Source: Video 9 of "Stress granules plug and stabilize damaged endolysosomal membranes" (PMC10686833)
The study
The authors ask what stress granules, which are RNA-protein condensates that depend on the RNA-binding protein G3BP1, do when the membranes of endolysosomes are damaged. They use human macrophages, computer simulations and cell-free artificial vesicles.

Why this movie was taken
It is part of the cell-free experiments. There are no cells here. A single giant unilamellar vesicle (DOPC:DOPS 9:1) encloses purified GFP-G3BP1 at pH 7.5. In a microfluidic device, the outside solution is exchanged for a hypotonic one at pH 5 containing poly(A)-RNA, meant to damage the membrane. Green: membrane dye ATTO 647N-DOPE. Magenta: GFP-G3BP1. Single panel, confocal time-lapse; the methods give 650 ms per frame, which fits 154 frames and the printed clock (00:00 to 01:39, read as min:s). Scale bar 10 µm. The methods say flow pushes vesicles against the device's posts; the faint outlines at the top are probably posts, but no label says so. The vesicle can shift or rotate in the flow. How clock zero relates to the solution exchange is not stated.

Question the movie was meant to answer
What happens to the membrane and to the enclosed G3BP1 after the outside solution is changed, where and when?

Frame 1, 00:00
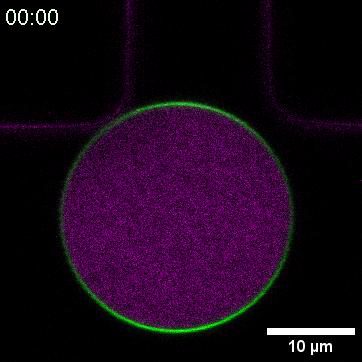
This cell-free vesicle reduces a damaged endolysosome to a few parts: a fluid DOPC:DOPS bilayer, made negatively charged by its PS, and purified G3BP1 inside. The geometry is inverted, because the lumen stands in for the neutral cytosol and the outside solution brings the acid, along with RNA. An intact bilayer lets water through but holds back protein and RNA. Hypotonic solution should therefore swell the vesicle and stretch its membrane until a pore opens; in plain lipid vesicles, such pores usually reseal within about a second, after letting out only part of the contents (PMC4197780). In other work, G3BP1 at neutral pH without RNA stays compact and self-inhibited, because its acidic region holds its RNA-binding region, and RNA opens it for condensation (PMC10170197); acid probably helps by weakening the same charge attraction. The experiment asks whether a breach lets these triggers meet G3BP1, and whether any condensate forms at the hole and affects it.

For now the vesicle is intact and G3BP1 is dissolved. The membrane forms a continuous, smooth circle about 26 µm across, and GFP-G3BP1 fills the lumen evenly, with no droplets, no rim enrichment and no visible leak. The membrane dye's uneven brightness probably reflects dye orientation relative to polarised excitation, not lipid domains. The round outline suggests a taut membrane, but cannot show whether the hypotonic solution has arrived.

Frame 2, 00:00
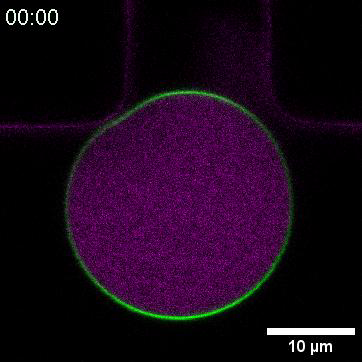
The vesicle has probably just been breached and is losing G3BP1. Within a single frame interval, under a second, a faint haze of GFP-G3BP1 signal appears outside the membrane, in the gap between the presumed posts and strongest along the post on the side opposite the contact. That would fit soluble protein jetting through a pore and being carried off by the flow. The membrane ring still looks continuous in this plane, so any hole is either above or below it or too small to resolve, and stray fluorescence in the flow remains possible.

The vesicle has also been pushed about 1.4 µm into the gap and now dents against the post corner. A fully taut sphere resists denting at fixed volume and area, so this fits tension released by outflow, though stronger flow alone could contribute. Its width falls by about 0.7 µm, partly because of the dent, so at most several percent of its volume has gone. The unchanged brightness of the lumen says little either way, because fluid pushed out through a pore carries protein at the lumenal concentration and leaves the rest undiluted. No G3BP1 condensate is evident, either in the lumen or at the membrane.

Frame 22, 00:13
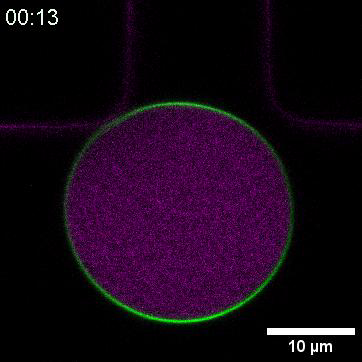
The vesicle is holding its contents again as far as haze can show: the GFP-G3BP1 signal outside drops by about nine tenths in the next frame, is gone within about two seconds and does not return here. If it was a leak, the pore was short-lived, as expected for a plain lipid bilayer whose line tension closes small holes. A puff washed away by the flow would look the same, but the vesicle's diameter also settles near 25.7 µm instead of returning to its first 26 µm or slightly more. That small lasting loss, roughly 4% of volume, supports a real outflow, unless the optical section has shifted.

The membrane stays continuous in this plane while the vesicle rides in and out of the gap. It is pushed deepest, and dented most, at about 5 s, then ends farther out and nearly smooth. This reversible denting points to varying flow pressure more than the earlier note allowed, and no swelling is seen.

G3BP1 remains evenly dissolved, without condensates, but its signal in the lumen has fallen by about 9% while the membrane dye barely changes. The faint post outlines dim by a similar amount, so bleaching or another overall loss of GFP signal explains this as well as slow leakage or acid entry. Any acid or RNA that entered was too little to trigger visible condensation.

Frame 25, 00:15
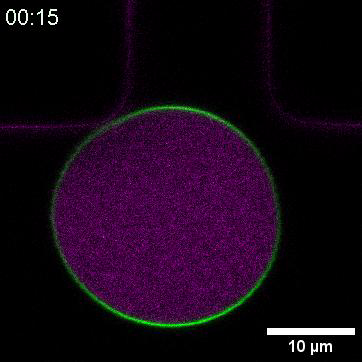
The vesicle remains sealed at this resolution and is mainly being moved by the flow. Within about a second it is pushed deeper into the gap, where its membrane flattens against the post corner, then it backs out and ends about 1.5 µm to the side of where it began. The dent deepens and relaxes with this movement, which supports changing flow pressure as its cause. The membrane yields but stays continuous in this plane, so pressing on the post opens no visible hole.

The vesicle also looks briefly longer along the gap, but its final width and height match the start. Movement during the line-by-line scan could produce that stretch, so it is not evidence of osmotic swelling.

GFP-G3BP1 stays evenly dissolved and similarly bright, with no haze outside and no condensate at the membrane, even where it touches the post. If acid is already outside, too little has probably crossed the bilayer to trigger visible condensation.

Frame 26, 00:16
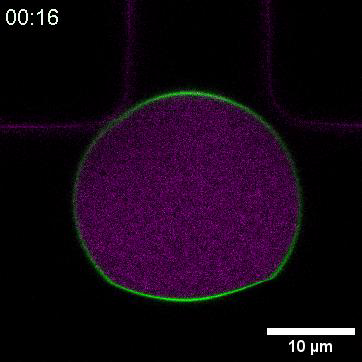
The vesicle still holds its membrane and contents while the flow pushes it about 1.6 µm deeper into the gap and 2.5 µm sideways. The side facing away from the gap now looks flattened, with bends at both ends, and the outline is about 1.3 µm shorter along the gap with nearly unchanged width. Because both bends lie at almost the same scan line, the vesicle probably lurched into the gap while its trailing side was being scanned. A real, brief flattening of a slack membrane cannot be excluded, but a sharp corner is hard for a fluid bilayer to hold without a local force or pinned site. The shortening is therefore weak evidence for volume loss.

No break is resolved in the bilayer, even at the sharper bend. GFP-G3BP1 remains evenly dissolved and similarly bright, without an external haze or a condensate at the bends, so neither marks a visible leak or G3BP1 assembly site.

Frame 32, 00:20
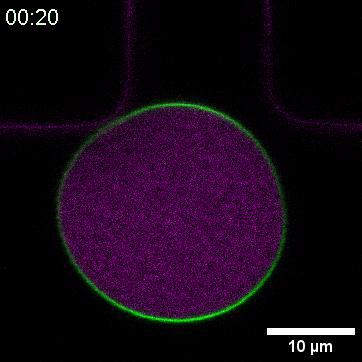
The vesicle survives its hardest squeeze so far and recovers its shape. Within one frame interval the flow drives its leading edge about 3.5 µm deeper into the gap, where the membrane folds inward against one post corner and the body narrows by nearly 1 µm. Over the next three seconds or so it slides back out, widening to its earlier 26 µm as the dent fades. A bilayer can stretch only a few percent before it ruptures, so bending this far probably draws on spare membrane area, which argues against strong osmotic swelling now.

This lunge supports the earlier reading that the flattened trailing side was motion caught mid-scan. The shorter final outline may have the same cause, so it does not show volume loss.

The membrane stays continuous in this plane, with no haze outside and a similarly bright lumen. G3BP1 remains dissolved, with no condensate even at the dent, so squeezing alone triggers neither a visible leak nor assembly.

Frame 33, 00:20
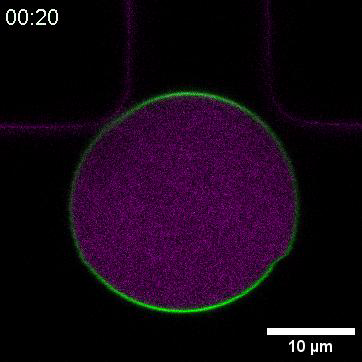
The vesicle stays sealed at this resolution and is again being shoved by the flow: within a second it moves about 1.1 µm deeper into the gap and 1.4 µm sideways, while its width and height stay essentially unchanged. The sharp notch on its trailing flank could look like a membrane tear, but the opposite flank bends at the same scan line. A jump partway through the line-by-line scan, farther into the gap and slightly sideways, would explain both: the two movements add to make a step on one flank and largely cancel on the other.

A real local inward buckle remains possible, but a fluid bilayer should smooth such a kink quickly unless something holds it. The membrane can be followed through the notch, dim but without a resolved gap. GFP-G3BP1 neither escapes nor gathers there, and the lumen stays evenly filled and similarly bright, so this is not evidence of a pore or a condensate plug.

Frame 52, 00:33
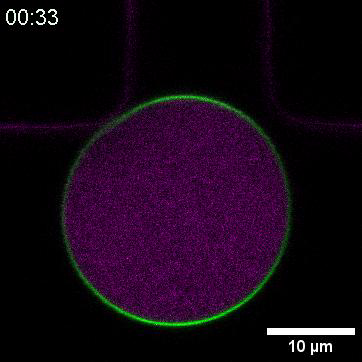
The vesicle may have leaked a second, smaller puff of G3BP1 while its membrane otherwise holds together. At about 22 s, as the flow pushes it about 0.7 µm deeper into the gap, a faint GFP-G3BP1 haze appears beside the same post corner as at the start, roughly a fifth as strong, and is gone in the next frame. Squeezing could briefly force solution out of a small pore; protein held in the crevice between membrane and post and then flushed out would look the same.

The flow dents the vesicle against the opposite post corner at about 22-24 s and again near 29 s. Each time it backs out and rounds up, so the bilayer behaves as a flexible sheet with no visible hole. The trailing-flank notch is gone by 22 s, and a similar one at 31 s is gone by 33 s. Such fleeting kinks fit jumps during the scan better than a pore or pinned site. The vesicle again measures nearly 26 µm in both directions, so the earlier shortening was not lasting volume loss, and no swelling is resolved.

GFP-G3BP1 remains evenly dissolved but has dimmed by about 7% in 13 seconds. The post outlines dim too, so this is not clean evidence of leakage. A tiny spot just inside the membrane at 31 s carries both labels, like specks that crossed the lumen at about 3 s, and is absent at 33 s. It is probably a drifting lipid particle, not G3BP1 assembly.

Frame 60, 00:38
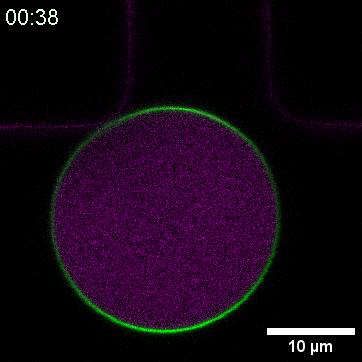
The vesicle stays closed and mostly relaxes away from the post, with no sign of damage or G3BP1 assembly. Its membrane is still slightly pressed in against the post corner at 33-36 s. It then backs out of the gap by about 1 µm and shifts about 1.2 µm sideways, and by 38 s the dent has largely smoothed. The shape again follows contact with the post, as expected for a flexible bilayer under varying flow pressure.

The width stays near 26 µm. The roughly 0.5 µm drop in height is within what movement during the scan can produce, so neither osmotic swelling nor lasting volume loss is resolved.

GFP-G3BP1 remains evenly dissolved at similar brightness, with no external haze. The tiny spot seen at 31 s does not reappear, so it gives no support for a growing condensate. The simplest reading is that the bilayer still keeps most acid and RNA away from G3BP1, though a small, subthreshold entry would be invisible here.

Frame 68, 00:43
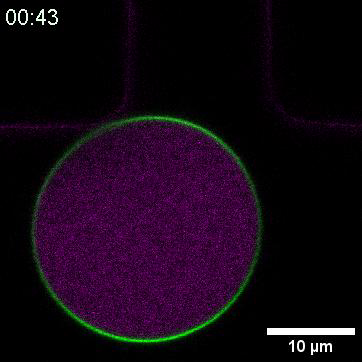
The vesicle stays closed and full while the flow shifts it against the post. It barely moves for about four seconds, then within about a second it backs out of the gap by roughly 1.1 µm and slides about 2 µm sideways. Its membrane remains slightly flattened beside the post corner, and both dimensions hold near 26 µm. Any osmotic water entry is therefore too small to resolve, or is offset by loss of contents.

Faint GFP-G3BP1-channel signal appears at the membrane near the post corner at 39 s, and just outside the flank on the post-contact side at 40 s. Neither persists in the next sampled view. They could be tiny leaks or protein-bearing particles carried past by the flow. The membrane shows no gap at either place, and the lumen stays evenly bright, so neither establishes a pore. Nothing remains attached there, and G3BP1 inside is still dissolved, so there is no sign yet of a condensate forming at the bilayer.

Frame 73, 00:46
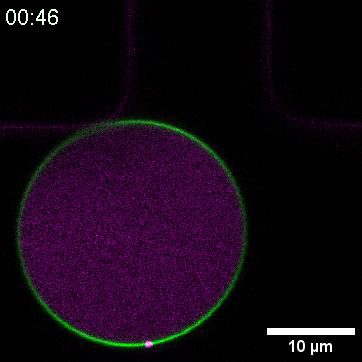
G3BP1 may have begun to condense at one site on the membrane. A compact GFP-G3BP1 spot, just under 1 µm across and far brighter than the lumen, sits on the bilayer on the side facing away from the post. It was absent until about 45 s, with at most a faint trace there one frame before. It carries no extra membrane dye, so it is a protein-rich body and not a lipid particle like the earlier specks. A small pore letting acid and RNA in could explain it: G3BP1 would meet both triggers most strongly at the hole, while dilution and buffering keep the rest of the lumen below threshold, still evenly dissolved and similarly bright.

One sharp sighting cannot establish this. No gap in the membrane, external haze or volume loss is resolved, so the pore is inferred, and plugging cannot yet be judged. A condensate formed elsewhere could have rotated into this plane, or a particle from the flow could have stuck; persistence or growth would help decide. The vesicle stays about 26 µm wide while sliding roughly 1.7 µm sideways. The spot lies opposite the post contact, so the denting there did not directly mark the site.

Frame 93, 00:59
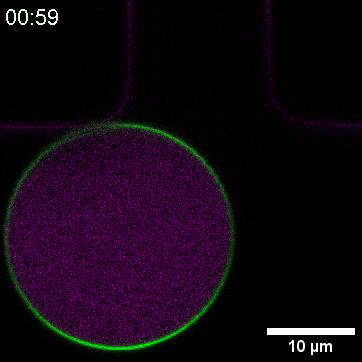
The vesicle settles into a closed, nearly still state, and the bright G3BP1 spot on its membrane is gone by the next frame and does not return to this plane. So brief a sighting fits a protein-bearing particle carried past by the flow as well as a condensate. A real condensate could still exist, because an object anchored in a fluid bilayer can be turned out of a thin optical section in less than a second. Dissolution after a pore resealed is also possible, but nothing here shows it.

The vesicle slides about 1.4 µm along the post, mostly before 55 s, without new dents or kinks, so the flow is probably steadier. Its membrane leaves no visible gap or scar where the spot sat, and its diameter stays near 26 µm, so net swelling is not resolved. GFP-G3BP1 remains even, without an external haze, but dims by about 7% over these 13 seconds while the membrane dye stays nearly level. The post outlines lose a little less, so bleaching could account for much of it, and slow leakage or acid entry for the rest. Acid and RNA have not driven condensation throughout the lumen.

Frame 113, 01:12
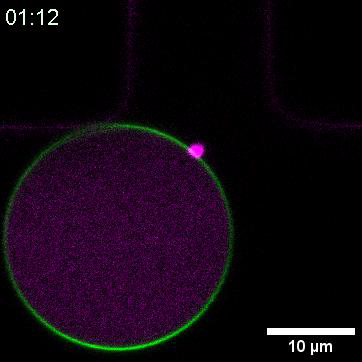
G3BP1 is very probably condensing at a small breach in the membrane, and the condensate is growing. A compact GFP-G3BP1 body appears at 61 s on the flank opposite the post contact, about 26 µm around the membrane from the spot at 46 s, so it need not be the same object. Through successive sharp views it enlarges from about 0.9 µm at 61 s to 1.1 µm at 65 s, 1.5 µm at 68 s and 1.8 µm at 72 s. It sits mostly on the outer face, suggesting that G3BP1 seeps through a pore, meets acid and RNA outside and condenses where it emerges. Such stepwise growth over 11 seconds rules out a passing particle here, though turning further into the optical plane could exaggerate it.

The condensate shifts about 4 µm along the bilayer between 66 and 68 s and nearly vanishes at 70 s, leaving only faint haze, then returns larger. The vesicle's centre does not move meanwhile, so rotation in place or drift in the fluid membrane must carry the condensate out of focus and back.

The vesicle remains about 26 µm wide, without a resolved gap. Its lumen dims by about 11%, more than the post outlines or the membrane dye, so some of this is specific to the enclosed protein: loss, acid dimming of GFP or its own bleaching. This is compatible with an imperfect plug, but does not prove sealing.

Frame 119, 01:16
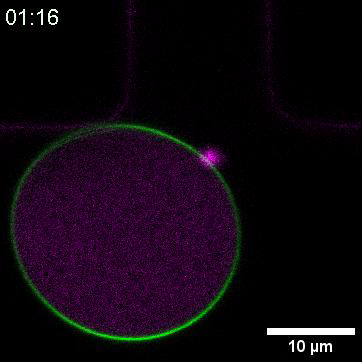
The G3BP1 condensate is staying attached near one site on the bilayer. Its GFP-G3BP1 signal fades over about a second, returns at full strength in the next frame at 74 s, nearly vanishes at 76 s and comes back again. A body this size is unlikely to dissolve and re-form in under a second. More likely the vesicle rocks in the flow and carries it through the optical plane, which also explains why it looks hazier when dim. That haze is therefore weak evidence for fresh leakage. At its sharpest the condensate is still about 1.8 µm across and mostly outside the membrane, so no further growth is resolved, and this focus effect could have exaggerated the growth noted at 72 s.

The last frame's skewed outline, about 1 µm shorter but no narrower, fits movement during the scan better than volume loss. The lumen remains evenly filled but loses about 7% of its GFP-G3BP1 signal in four seconds, faster than before, so slow leakage, or acid dimming GFP, probably continues with the condensate in place. It may slow the exchange, but a tight seal is not shown, and a plain bilayer pore that mostly closed by itself would look the same.

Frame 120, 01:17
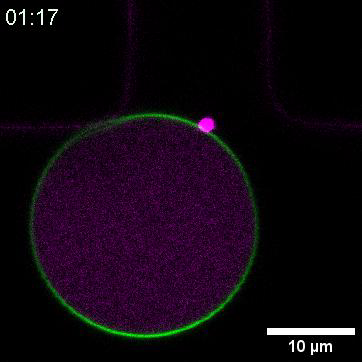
The G3BP1 condensate remains attached to the bilayer as the vesicle probably rolls slightly along the post. In under a second the vesicle slides about 2 µm and moves 0.8 µm deeper into the gap, while the condensate shifts roughly 3 µm along the membrane toward the gap. Rolling against the post would turn the membrane in that direction, though drift of the condensate within the fluid bilayer could add to it.

The same turn probably brings the condensate back into focus: the hazy GFP-G3BP1 signal becomes a sharp, round body about 1.8 µm across, no larger than at 72 s, so this is not new assembly. It sits almost wholly outside, touching the membrane over a small patch. That fits G3BP1 condensing where it emerges through a pore, but the pore itself is hidden.

The outline is nearly round again, supporting scan movement rather than volume loss. The lumen stays similarly bright and no haze trails outside, so any leak is small; whether the condensate is sealing it remains unproven.

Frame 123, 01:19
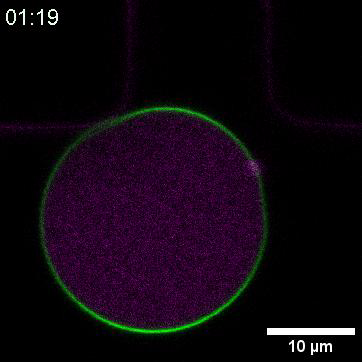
The G3BP1 condensate is swept along the vesicle surface and probably out of focus, still attached as far as can be seen. After barely moving, it travels about 5 µm along the membrane in one frame interval, then another 1 µm, away from the gap. Diffusion of so large a body would be too slow for this, so the flow is likely spinning the vesicle or dragging the condensate through the fluid bilayer.

The vesicle moves only about 1 µm, and rolling on the post would turn it the other way, so the previous note's rolling explanation does not cover this shift.

The condensate briefly flattens against the membrane, which could mean wetting or mere scan distortion. Its GFP-G3BP1 signal then fades to a haze straddling the bilayer. Defocus explains that better than dissolution, given its earlier returns. The vesicle stays near 25.5 µm with no trailing leak, while its evenly filled lumen dims by another 3-4% in two seconds. That steady decline fits slow leakage or acid entry past a leaky plug; bleaching may contribute.

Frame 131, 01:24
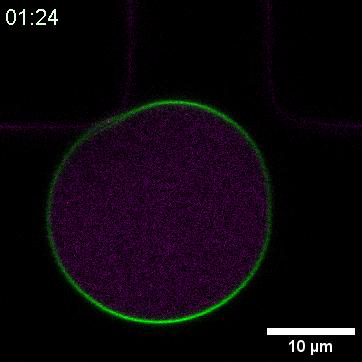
The G3BP1 condensate is probably being carried around the vesicle and out of the optical plane, rather than dissolving. It brightens slightly on the flank opposite the post contact at about 80 s without coming into sharp focus, fades by 81 s and disappears. About a second later a faint GFP-G3BP1 spot appears some 11 µm farther along the membrane, away from the gap, moves about 2 µm on in the next frame, then vanishes too. This continues the sweep seen just before, in the same direction, and its speed of several µm per second suits surface flow or vesicle rotation far better than diffusion; a second condensate turning into view is also possible.

The flow pushes the vesicle about 1 µm deeper, and its membrane dents more at the post corner, so the bilayer is still slack enough to bend. Both diameters fall by about 0.3 µm, which could be slight volume loss or a section farther from the equator.

The lumen stays evenly filled but loses about 15% of its GFP-G3BP1 signal in five seconds, clearly faster than before, while the membrane dye barely changes. Leakage or acid entry is probably speeding up, although the post outlines also begin to fade, so part of the change may be shared by the whole GFP channel. No gap or trailing haze is resolved, and with the condensate out of view its role as a plug cannot be judged.

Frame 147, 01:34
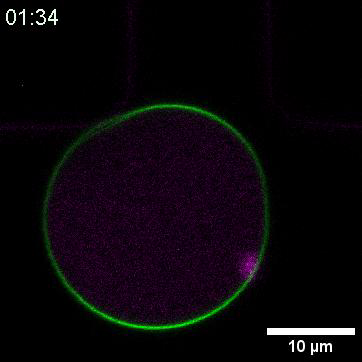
GFP-G3BP1 signal in the vesicle is now falling fast, although its bilayer still looks continuous. The evenly spread lumenal signal drops by over a third in ten seconds, while the membrane dye holds up and both diameters stay near 25 µm. Leakage through a pore outside this plane, with outside solution replacing the lost content, could do this; so could acid entering and dimming GFP without protein leaving. Neither is secure, because the faint post outlines fade by nearly the same fraction, so a loss shared by the whole GFP channel may explain much of it. An accelerating fall is not what simple bleaching gives. A tight plug looks less likely.

The condensate has not gone. A hazy GFP-G3BP1 body straddles the membrane beside the gap at 85 s, and a faint haze then lingers just inside that flank until about 93 s, as expected for a body above or below the optical plane. Within about a second it is swept some 13 µm along the membrane, away from the gap, and at 94 s appears as a hazy body about 2.6 by 1.5 µm. The same direction and route were seen at 78-83 s, so a single condensate circling on a turning vesicle is the simplest account. Most of it lies inside the outline, but an external body off the equator would project there too.

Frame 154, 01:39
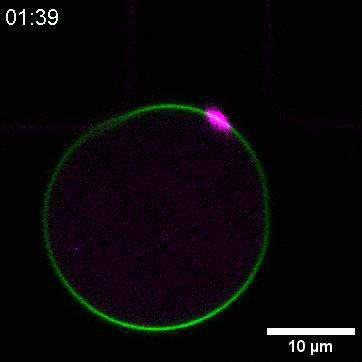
The G3BP1 condensate has probably grown at the membrane, while the lumen's GFP-G3BP1 signal keeps falling. Its hazy signal sweeps on away from the gap and fades by 96 s; a faint haze then appears just inside the gap-facing membrane, and in the next frame, at 99 s, a large, sharp condensate sits beside the gap, more than 20 µm around the membrane from where it was last seen. It returned to the same place at 85 s after the same sweep, so one condensate carried round a turning vesicle about every 13 seconds is likelier than two. It is now about 3.3 µm long and 1.7 µm thick, against 1.8 µm when last sharp, so defocus does not explain its size, though motion could lengthen it.

The condensate straddles the bilayer, about half on each side, and spreads along it like a lens, as expected for a liquid wetting a membrane or filling a pore; no hole is resolved beneath it. The vesicle stays about 25.3 µm wide without collapsing, which is compatible with a plug. But the lumen loses another third of its signal in five seconds, so sealing remains unproven. The condensate occupies only about a thousandth of the vesicle's volume, so uptake into it could account for most of the missing protein only if it were hundreds of times more concentrated than the lumen was.

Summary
The vesicle reduces a damaged endolysosome to a PS-containing bilayer separating neutral G3BP1 from acid and RNA. For about 45 s the bilayer looks closed, bending reversibly as flow presses it against the post, while G3BP1 remains dissolved. A brief external haze in the first second, with a lasting drop of about 0.4 µm in diameter, was probably a transient leak; a fainter puff follows at the same place at 22 s. A GFP-G3BP1 spot sits on the membrane at 46 s for about one frame. A condensate appears elsewhere on the membrane at 61 s and grows stepwise from 0.9 to 1.8 µm by 72 s, mostly outside. It then comes and goes as it is carried round the vesicle, and by 99 s a body 3.3 µm long straddles the bilayer. The vesicle does not collapse. Lumenal GFP-G3BP1 signal falls throughout, by about 20% at 46 s, 40% at 77 s and 80% at the end, accelerating after the condensate forms, while the membrane dye loses only about 6%.

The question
The movie answers partly. It clearly shows G3BP1 forming a localised, membrane-attached condensate while the rest of the lumen shows none, with persistence and enlargement from 61 to 72 s. It lies away from the post contact, first mainly on the outer face, later across the bilayer. The membrane remains continuous where resolved, without net swelling or collapse. A pore is the likeliest way for G3BP1 to meet RNA, but none is seen. Survival of the vesicle fits plugging; the accelerating lumenal loss argues against a tight seal, if it is leakage. Without a G3BP1-free control or a leak marker, the frames cannot show that the condensate seals or stabilises damage.

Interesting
1. The lumenal dimming has no single secure cause. The post outlines, also seen in the GFP channel, fade by about 70%, and over the last 20 s nearly in step with the lumen, so part may be optical or bleaching, or acid acting on GFP protein stuck to the posts. Acid entry could dim the lumen too, since EGFP has a pKa near 5.9 (PMC4207750). The paper's glycinin vesicle (Supplementary Video 11) shows a similar fall, about 83% in 46 s with a steady membrane, but its FITC label is also pH-sensitive. High confidence that leakage alone is not shown; test with a lumenal pH dye, an acid-insensitive G3BP1 tag and an inert leakage tracer.

2. The condensate seems to circle the vesicle. Twice, at 78-83 s and 94-96 s, it sweeps the same way along the membrane, leaves the plane, and returns beside the gap about three seconds later (85 and 99 s). One body on a vesicle turning in the flow explains this better than several condensates or repeated dissolution. Moderate to high confidence; volumetric imaging with a fixed membrane mark would test it.

3. The condensate goes from a round body touching the outer face (77 s) to a lens across the bilayer (99 s). This could mean growth through a pore and wetting of both faces. Moderate confidence in the shape change, low in its cause, because rotation or motion could mimic it; fast volumetric imaging with FRAP would test it. At about a thousandth of the vesicle's volume, it would need to be hundreds of times more concentrated than the lumen to hold most of the missing protein.

4. The vesicle never visibly swells: its diameter falls from about 26 to 25.3 µm, mainly in two small steps, in the first second and at about 77-82 s, the second just before the lumenal loss quickens. Low confidence that these are outflow events, since the section may leave the equator; vary osmolarity, pH and flow separately while tracking volume.

